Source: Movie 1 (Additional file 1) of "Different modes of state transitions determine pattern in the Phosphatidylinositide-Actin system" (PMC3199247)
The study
The authors depolymerize actin in Dictyostelium cells with latrunculin A, rinse the drug away, and film how actin patterns reorganize at the cell surface attached to the substrate. During recovery, actin waves form there; the area enclosed by a wave is called the inner territory, the rest of the attached surface the external area. They relate these patterns to membrane signals.

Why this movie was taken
It is part of a basic survey of markers in wave-forming cells. The cell (AX2-214 background) expresses a GFP-tagged Ras-binding domain of Raf1 (green, reports activated Ras) and mRFP-LimEΔ (red, filamentous actin). It is imaged by TIRF, which highlights structures close to the attached surface. Both panels show the same cell: actin is displayed at low brightness on the left and enhanced on the right, so that weaker actin structures and the whole attached area can be seen. The printed clock runs from 0 to 147, probably seconds (unit not stated for this movie). A scale bar is drawn; its length is not stated for the movie (10 µm in the matching figure).

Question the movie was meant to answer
Where on the attached cell surface is Ras active over time, relative to the actin pattern?

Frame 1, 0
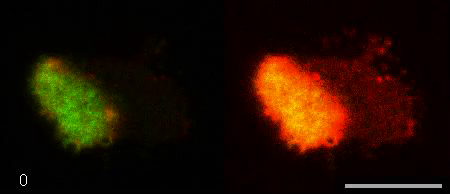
This is the substrate-attached membrane of a *Dictyostelium* cell rebuilding its actin cortex after latrunculin A, which sequesters actin monomers, has been rinsed away. In such cells, actin polymerizes as a travelling wave that divides the membrane into an inner territory and an external area. Ras is a membrane-anchored switch: exchange factors load it with GTP, and GAPs turn it off. The Raf1 Ras-binding domain is recruited from the cytosol by Ras-GTP, while LimEΔ marks filamentous actin. In other work on these cells, Ras-GTP promotes PI3K activity and PIP3 production, which favour actin assembly. The movie asks whether Ras activity follows the wave itself or the territory it encloses.

At clock 0 the membrane is already polarized into two states. Active Ras fills a broad territory at one end of the cell, and actin is relatively stronger in patches along its border, most clearly where it faces the rest of the cell, so this is probably an established inner territory with an uneven wave front. The remaining attached membrane, revealed by enhanced actin, holds only weak actin with a few peripheral spots and almost no Ras-binding signal. Closer membrane apposition could brighten both probes, but would not by itself explain their different distributions. One frame cannot show whether the border is advancing.

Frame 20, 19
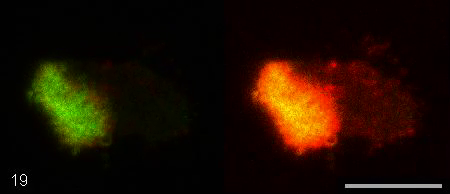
The Ras-active territory persists but shrinks slightly, so the border I took for a wave front is not advancing into the external area. Along that border Ras-GTP draws back a little, most clearly in the upper half, while the territory's outer side, at the cell edge, only ruffles in place. Filamentous actin outlasts the Ras-binding signal at the retreating border, leaving an actin-rich, Ras-poor fringe. One explanation is that GAPs switch Ras off there before the actin network has disassembled; the strong actin patch seen there at clock 0 has already faded by about clock 6, so the actin itself turns over within seconds if the clock is in seconds.

Inside the territory Ras stays active throughout, which favours Ras marking the enclosed area rather than the actin border alone. The external area remains Ras-poor, although small actin foci appear, shift or fade there. These are probably local Arp2/3-driven assemblies, some perhaps endocytic, and they show no detectable Ras-GTP enrichment.

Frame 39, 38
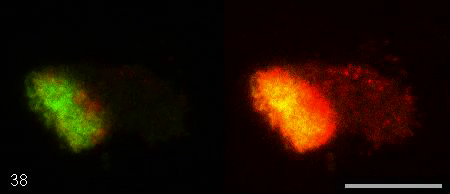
The Ras-active territory keeps narrowing, and its border with the external area becomes more clearly layered. Along the middle of that border the outer limit of dense actin draws inward slowly and steadily, while Ras-GTP draws back further, so the actin-rich, Ras-poor fringe is wider there than at the start. Within the fringe, one actin patch strengthens from about clock 20, dips only slightly around 30 and stays nearly one and a half times as strong as the rest of the territory through 38. In other work, actin in these waves exchanges within about 10 seconds (PMC2851664), so a patch that lasts this long is probably being renewed by continued polymerization rather than left over. Ras inactivation by GAPs could explain the fringe, with Arp2/3 activity probably sustaining its actin; neither is labelled here.

Ras-GTP continues to fill the territory's interior, supporting a territory-wide active state with actin strongest at its border. The cell-edge side of the territory stays where it was, so the area is being lost from the inward-facing side. In the external area, small actin foci come and go, gathering near one cell margin by clock 32–38. They still lack detectable Ras-GTP, so actin assembly alone does not bring Ras activation with it.

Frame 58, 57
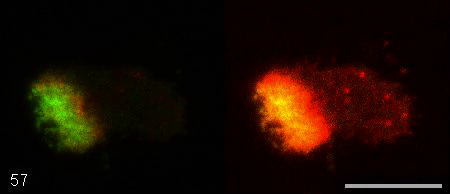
The inner territory keeps losing ground on the side facing the external area, where its actin border and the Ras-active zone behind it draw in together and the actin-rich, Ras-poor fringe moves with them. The strong actin patch in the middle of this fringe fades by about clock 50 and another forms there by 54, so actin at a retreating border is taken apart and rebuilt rather than simply left behind. Actin also becomes relatively stronger than Ras-GTP around the territory's upper end, so the layered arrangement extends beyond the middle of the border. Ras probably turns off at this rim before the actin network disassembles.

The outer, cell-edge side behaves differently. From about clock 41 it becomes ragged: small lobes rich in Ras-GTP but poor in actin reach slightly beyond the earlier edge, separated from the territory by gaps where both probes disappear. A deeper notch opens by 54–57 farther down the same side. Joint loss suggests that membrane there is lifting out of the TIRF field, rather than Ras simply being inactivated, and the lobes are probably parts of the same active membrane touching down. The remaining interior stays Ras-active.

In the external area, the foci clustered near one margin give way to fewer, more discrete ones. Some remain recognizable for roughly 10 clock units, consistent with endocytic actin patches, and still show no detectable Ras-GTP.

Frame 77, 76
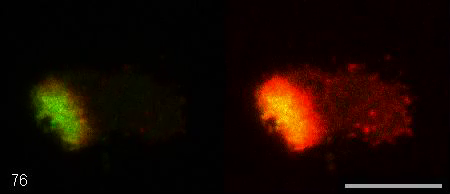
The Ras-active territory keeps narrowing, mainly because its border with the external area draws back toward the cell edge, most clearly at the lower end. Ras-GTP and the actin-rich, Ras-poor fringe retreat together, and the fringe now follows nearly the whole inward-facing border and curves around the upper end. A fringe that keeps its layering while moving suggests continual remodelling: Ras is probably inactivated at the rim, with actin disassembly following behind. The remaining interior stays Ras-active.

The cell-edge side does not retract. Its notch largely fills by clock 65–66, reopens over about 70–75 and is smaller again at 76. Both probes vanish and return together, favouring membrane that repeatedly lifts or withdraws and re-attaches while still carrying active Ras.

In the external area, actin foci distinct at clock 63–66 fade by 70–73, and others appear near the far margin by 76, again without detectable Ras-GTP.

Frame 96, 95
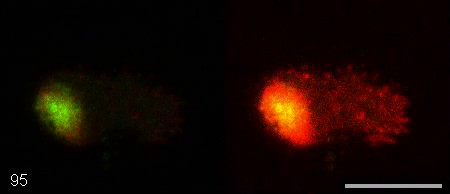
The inner territory keeps shrinking, and its Ras-active zone takes up a decreasing share of the actin-rich area. By clock 86 the actin-rich, Ras-poor rim has broadened around the upper end. By 95 it also occupies most of the lower end, leaving Ras-GTP as a compact, rounded core. The binding signal remains strong in that core, arguing against uniform decay of Ras activity or simple bleaching. More likely, Ras is being switched off from the border inward, perhaps by GAPs outpacing exchange factors, while positive feedback sustains the centre. Actin at the rim is lost later or is still being renewed.

The cell-edge side continues to fray: short projections at 82 give way to a smoother edge at 89, and small remnants carrying both probes at 92 are gone by 95, again suggesting unstable attachment.

In the external area, actin foci become more numerous than in the previous intervals and turn over without detectable Ras-GTP, one persisting from about 89 to 95. New ones line the upper margin from about 91. The short, finger-like actin extensions at the far margin, already present by about 83, stand out more by 95; they may be small protrusions or retraction fibres.

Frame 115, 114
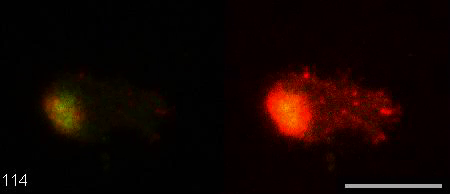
Ras is now turning off in the core of the inner territory as well as at its border, while the actin there grows denser. The Ras-binding signal drops between about clock 97 and 100, holds until about 106, then falls again through 114. Filamentous actin keeps its level until about 108, then strengthens by roughly a quarter by 114 as the territory compacts, so the same amount of actin is gathered into a smaller area. This corrects my view that feedback was sustaining the centre. GAPs may now be outpacing exchange factors throughout; bleaching is a minor contributor at most, because the diffuse probe over the external area fades far less than the core. Opposite changes in the two probes also argue against the membrane simply moving away from the substrate.

The actin-rich, Ras-poor rim also becomes clear along the cell-edge side by 108–114, so it nearly encircles the remaining Ras-GTP. As the territory contracts into a smaller oval, weak-actin membrane remains attached beside its upper end, so there the membrane has changed state rather than detached. The cell edge itself also draws inward.

The external area narrows too, its lower margin indenting and its far margin retracting, and the whole attached footprint loses about a fifth of its area. Actin foci sharpen from about 101, and strong ones sit at the far and upper margins by 114, without detectable Ras-GTP.

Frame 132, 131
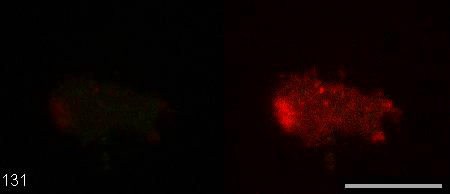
The inner territory now collapses in two overlapping steps: Ras switches off first, then its actin disassembles. Actin in the shrinking patch is at its densest at about clock 116–120, while Ras-GTP there is still falling. The remaining Ras-GTP core dwindles through 122 and is essentially undetectable by 125, when filamentous actin still forms a dense oval. Actin starts to fall at about 122, is down to half its peak by about 128, and narrows mainly from its inward-facing border toward the cell edge; by 131 only a small, weaker patch remains. A faint, diffuse Ras-binding signal persists almost unchanged over the rest of the attached surface, probably unbound cytosolic probe, so bleaching cannot explain the abrupt loss in the core. Ras inactivation probably removes the drive for new actin assembly. In other work, actin in these waves exchanges within about 10 seconds (PMC2851664), so a loss this fast fits a network that is no longer renewed, if the clock is in seconds; the order alone does not prove cause.

Weak-actin membrane remains attached over much of the area the territory has left, which has taken on the external state, but the cell edge beside the patch also retracts, so part of the area is lost by detachment. Elsewhere, several discrete foci visible at 125–128 weaken by 131, while actin strengthens at the far margin on either side of an indentation, without detectable Ras-GTP.

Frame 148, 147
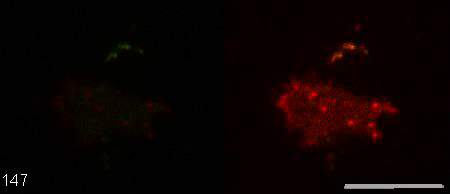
The former inner territory finishes converting to the external state. Its residual actin patch is faint by clock 134 and gone by 136, leaving the attached membrane weak in actin, apart from the tips at the far margin, and without Ras-GTP enrichment. Most of the area the patch last occupied stays attached, so the wave state was lost without the cell letting go altogether, although the whole footprint is still shrinking slowly. Discrete actin foci, sparse at 134–136, reappear from 137 and become numerous and strong by 144–147, some within or beside the old territory, and short actin-rich projections form at its cell edge from about 142. None shows detectable Ras-GTP, so this assembly is probably driven by other local inputs.

Meanwhile, a Ras-GTP- and actin-containing spot appears beyond the upper margin at about 136–137, brightens by 139 and lengthens into an arc by 142–147. The arc bows away from the cell and is separated from it by about a third of the scale bar. Ras-GTP is strongest relative to actin at 139, and actin then gains on it. It is probably a raised protrusion or cup rim of this cell touching down, which in other work can start a new basal wave (PMC5154761), though a neighbouring cell is possible. Its strong Ras-binding signal shows that Ras activation can still be detected, although probe arriving from outside the TIRF field may be less bleached.

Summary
The substrate-attached membrane of this recovering *Dictyostelium* cell holds two states: an inner territory rich in Ras-GTP and filamentous actin, and an external area with weak actin and scattered foci. Ras probably cycles through activation by exchange factors and inactivation by GAPs, and its active form probably supports actin assembly. The movie shows the territory shrinking and being lost, not spreading.

At clock 0 Ras-GTP fills a broad territory with an uneven actin border. That border draws back from early on, and by 95 it has crossed about a quarter of a scale-bar length, while the cell-edge side of the territory hardly moves. By 38 an actin-rich, Ras-poor fringe lies along the retreating side, and by 95 it extends around both ends, leaving a Ras-active core. The core dims from about 97 and is essentially undetectable by 125. Actin instead condenses as the territory compacts, is densest at about 116–120, then disperses, and its last patch disappears by 134–136. The cell's attached footprint also falls by more than half over the movie. Roughly 60% of the original territory is still attached at the end, in the external state; the rest is lost as the cell edge retracts. Discrete foci become strong there by 147.

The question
Ras is active across the inner territory, with little or no detectable activity in the external area. Clocks 0, 38 and 76 show this clearly: Ras-GTP fills the interior, while enhanced actin shows that the external membrane is attached. Ras activity therefore marks the enclosed area rather than the actin-rich border or the external foci. Over time its zone contracts inside the actin (95, 114), then disappears before the actin does (125). The movie answers the spatial question clearly for this cell, but the temporal one only partly: it shows decline, not initiation or clear expansion. Bleaching is at most a minor part of the dimming, because the diffuse probe elsewhere fades by no more than about a third over the movie. The Ras-GTP-bearing arc at 137–147 lies outside the main attached area and has uncertain origin.

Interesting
1. Ras-GTP is lost before actin, both at the retreating border and in the final collapse, where actin even becomes denser while Ras-GTP falls. Local Ras inactivation may end the drive for assembly, leaving contraction and turnover to remove the network. I am confident of the order, but not of the cause. Optogenetic Ras control, RasGAP mutants and labelled Arp2/3 could test it.

2. External actin foci lack detectable Ras-GTP. They become more numerous at about 77–114 as the territory shrinks, thin out around its collapse, and are strongest at 144–147. In other work, small clathrin-induced actin patches are the first structures to return after latrunculin A (PMC2851664), so they may be endocytic; adhesion is another possibility. Release of shared actin-assembly factors could explain the late burst but not the earlier one so simply. The foci are clear; their identity and any competition are guesses. Clathrin and Arp2/3 labelling, with foci counted across many collapses, would help.

3. As the attached territory disappears, a Ras-GTP- and actin-rich arc emerges beyond the upper margin. Ras activity may have moved to a raised protrusion or cup touching down, as ruffles that seed basal waves do in other work (PMC5154761), or the arc may belong to a neighbour. I am confident it appears, but unsure what it is. Volumetric imaging with a membrane marker and fluid-phase dextran would decide.

